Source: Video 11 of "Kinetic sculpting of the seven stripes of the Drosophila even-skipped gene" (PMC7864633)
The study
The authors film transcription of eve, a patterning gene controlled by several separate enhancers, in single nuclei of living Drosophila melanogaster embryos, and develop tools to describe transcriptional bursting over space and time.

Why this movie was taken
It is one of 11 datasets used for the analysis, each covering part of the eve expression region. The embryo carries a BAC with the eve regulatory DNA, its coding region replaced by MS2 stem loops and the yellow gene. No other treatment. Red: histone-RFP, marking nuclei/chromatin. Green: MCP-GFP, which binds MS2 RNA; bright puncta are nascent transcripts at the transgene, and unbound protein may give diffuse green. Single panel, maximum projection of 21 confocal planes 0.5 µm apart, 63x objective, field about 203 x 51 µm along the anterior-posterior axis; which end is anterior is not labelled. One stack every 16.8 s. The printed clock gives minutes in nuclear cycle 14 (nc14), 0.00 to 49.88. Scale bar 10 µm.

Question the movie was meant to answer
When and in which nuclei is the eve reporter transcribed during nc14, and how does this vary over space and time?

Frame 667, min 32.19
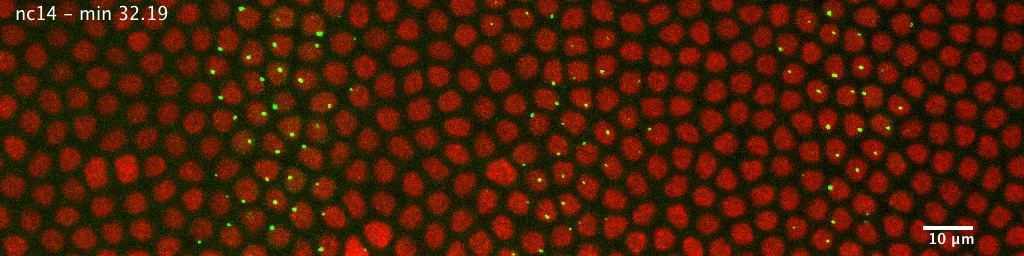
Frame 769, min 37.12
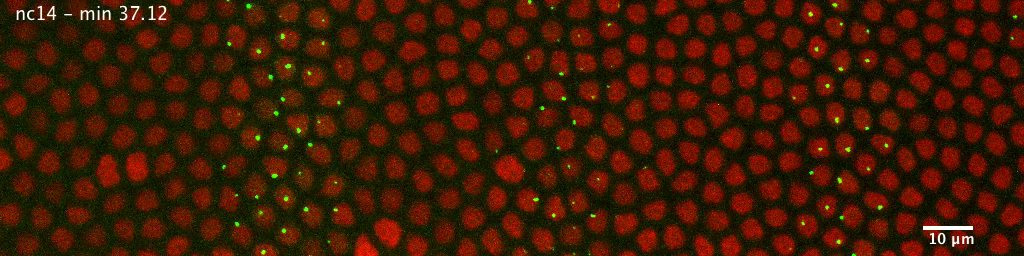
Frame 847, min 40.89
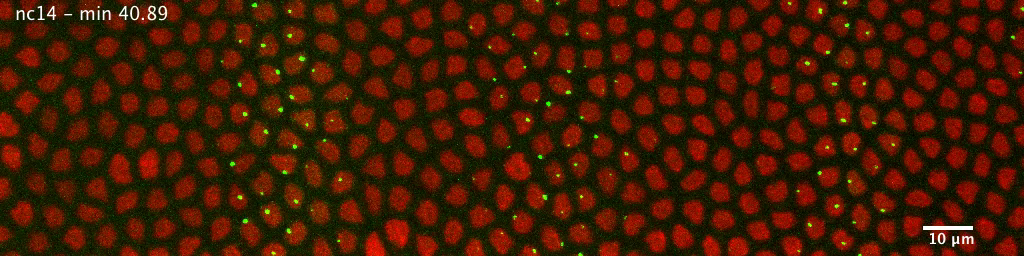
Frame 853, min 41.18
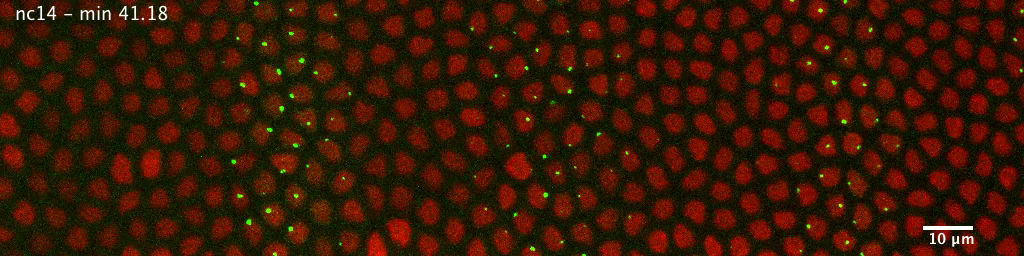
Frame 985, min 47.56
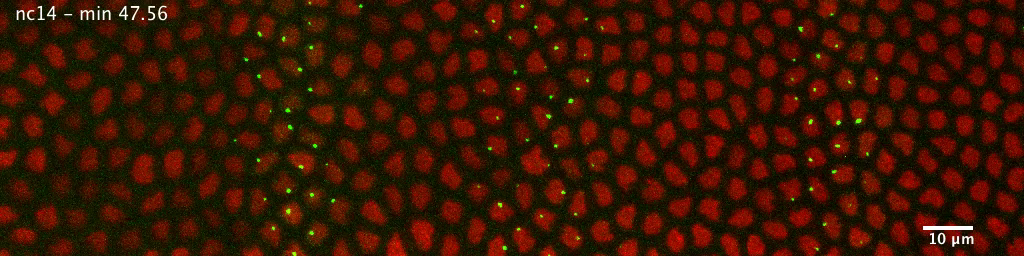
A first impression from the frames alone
Stripe 2 dips and then refires on a different set of nuclei, possibly an enhancer hand-off. Seen: the middle band looks sparse and weak at about 35–37 min, then becomes populated and brighter at 39.73–42.63, now biased to its anterior side. Known: a separate late eve element, dependent on pair-rule inputs including Eve, takes over in later cellularization and favours sharp anterior margins. Inference: the dip and displaced recovery may be the hand-off from the early stripe enhancer to the late one, an alternative to simple gap-border movement. Endogenous Eve could supply the feedback because the reporter lacks eve coding sequence.

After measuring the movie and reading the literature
Eve stripe 2 regains silent nuclei in front
In one fly embryo, 18 of 73 tracked nuclei in or near the second eve stripe were silent for several minutes, then became active from about 39 minutes on its front side, and most had been active earlier; what switches them back on was not tested.

The tests that would decide the enhancer hand-off (reporters lacking the late element or the stripe-2 enhancer, or eve mutants) cannot be run on these movies, so cause is untested.

The first reader saw stripe 2 thin out at 35-37 min and refill on its anterior side at 40-43 min. Half holds. I detected puncta on each distinct image, tracked nuclei, and assigned puncta to them.

The dip is minor: amplitude falls 15% and active nuclei go from 26 to 24 of 73. Eighteen core nuclei stay 80-96% active. There is no pause between two programmes.

The refilling is real. Eighteen of 73 nuclei, on average 15 µm anterior of the core, are essentially silent at 30-37 min, then become active with median onset 39.9 min; 13 of the 18 had been active earlier. A second test without fixed windows finds 11-14 of 73 re-activated after at least 8 min of silence. Nine posterior nuclei shut off by 42 min. Histone signal is continuous and neighbouring stripes do not jump, which argues against depth or display steps.

Several measurements went against a sudden switch. Across all 18 nuclei, a front moving anteriorly at about 3.7 µm/min fits better than one common onset; only a post hoc inner band of 13 shows no ordering. Onset clustering (p=0.045) does not survive correction for ten tests. Re-activation is not unique to D10 either: D1 has 4-6 of 36, with poorer tracking, while D8, D9 and D11 have 0-3 each. All five embryos shift stripe 2 anteriorly; only D10 shows the jump in active count near 39 min.

The source paper reports stripe movement by anterior gain and posterior loss, plotted in Fig. 7D, while calling stripes 1-3 largely stable. Its per-movie plot smooths this event; its promoter-state animation of D10 shows it. Figures 2, 4 and 5 and the reporting form do not discuss it.

For a late-element hand-off: a late stripe 1 appears after about 30 min in the same reporter lacking the stripe-1 enhancer. Against: the core never pauses, stripe 1 gains few or no nuclei, onsets are ordered like a moving border, and fixed-tissue work places late-element activity around gastrulation, with indirect autoregulation.

My judgement: the known anterior exchange of nuclei, made conspicuous in D10 because its anterior flank had first drawn back. What is left as new is a modest detail, the reuse of early-active nuclei in one or two of five embryos.

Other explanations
1. Late-element takeover as main driver of the refire (about 25%). The decisive tests (reporter lacking the late element or stripe-2 enhancer; eve mutants) cannot be run with these movies. For: the BAC includes the late element; in the same BAC without the stripe-1 enhancer a dim stripe 1 appears after about 30 min, perhaps from the late element; gains near 38-43 min also occur in stripes 3 and 4. Against: core never pauses; stripe 1 gained 0-2 nuclei per embryo by fixed window; front-to-back ordering; few reactivated nuclei in D8, D9, D11. Clark and Akam place late-element activity at phase 3, around gastrulation, with Opa as likely activator and indirect 'autoregulation', so direct Eve feedback is weakest.
2. A repressor border (for example Giant) that retreats and returns, acting on the stripe-2 enhancer: one form of the best explanation; no repressor was imaged.
3. Chance clustering of bursts (about 8%). For: clustering not significant after correction. Against: about 8 min of silence in 18 nuclei on one flank, then sustained activity.
4. Depth, focus, bleaching or display (about 2%). Against: continuous histone signal, nuclei in view, neighbouring stripes unaffected. A very local depth effect is not fully excluded in a projection.

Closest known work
Nearest: PMC7864633 (opened; source). Same data; reports anterior gain/posterior loss in all stripes. Left as new: only that in D10 (11-14 of 73) and probably D1 (4-6 of 36) some stripe-2 nuclei had fired early, gone silent and fired again.
PMC11627552, Berrocal 2024 (opened passages): same BAC minus the stripe-1 enhancer; a dim stripe 1 after about 30 min, perhaps by the late element; different stripe, mutant reporter.
PMC5035143, Clark and Akam 2016 (opened passages): stripe elements give way to the eve late element at phase 3; fixed tissue, no single-nucleus timing.
PMC10373528, Birnie 2023 (opened passages): live, timed enhancer hand-off in ftz with an intermediate phase of about 10 min; different gene, isolated enhancers tested.
PMC10948998 (opened passages): live eve dynamics with altered Kr dose; anterior stripe-2 border unchanged, assigned to Giant; no refire in passages found.
PMC12752513 (abstract only): ftz stripe-specific and 7-stripe elements compensate.

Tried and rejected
Whole-stripe dip as a switch-off: 15% only, core stays on. Complete replacement by a different set: 18 kept, 18 gained, 9 lost. My own first claim of a D10-only, step-like reactivation: narrowed, because the window-free test finds it in D1 too and a moving front fits the 18 onsets better than a common time. Synchrony p=0.0022 in a check: invalid, events counted twice; replaced by a check. Focus and bleaching: checked with histone signal. First detection script gave no output; rerun as a check. Tracking is poorer in D1 (15% of spots unassigned), so its counts are weak either way. Search for the late element's original papers found none openly available.

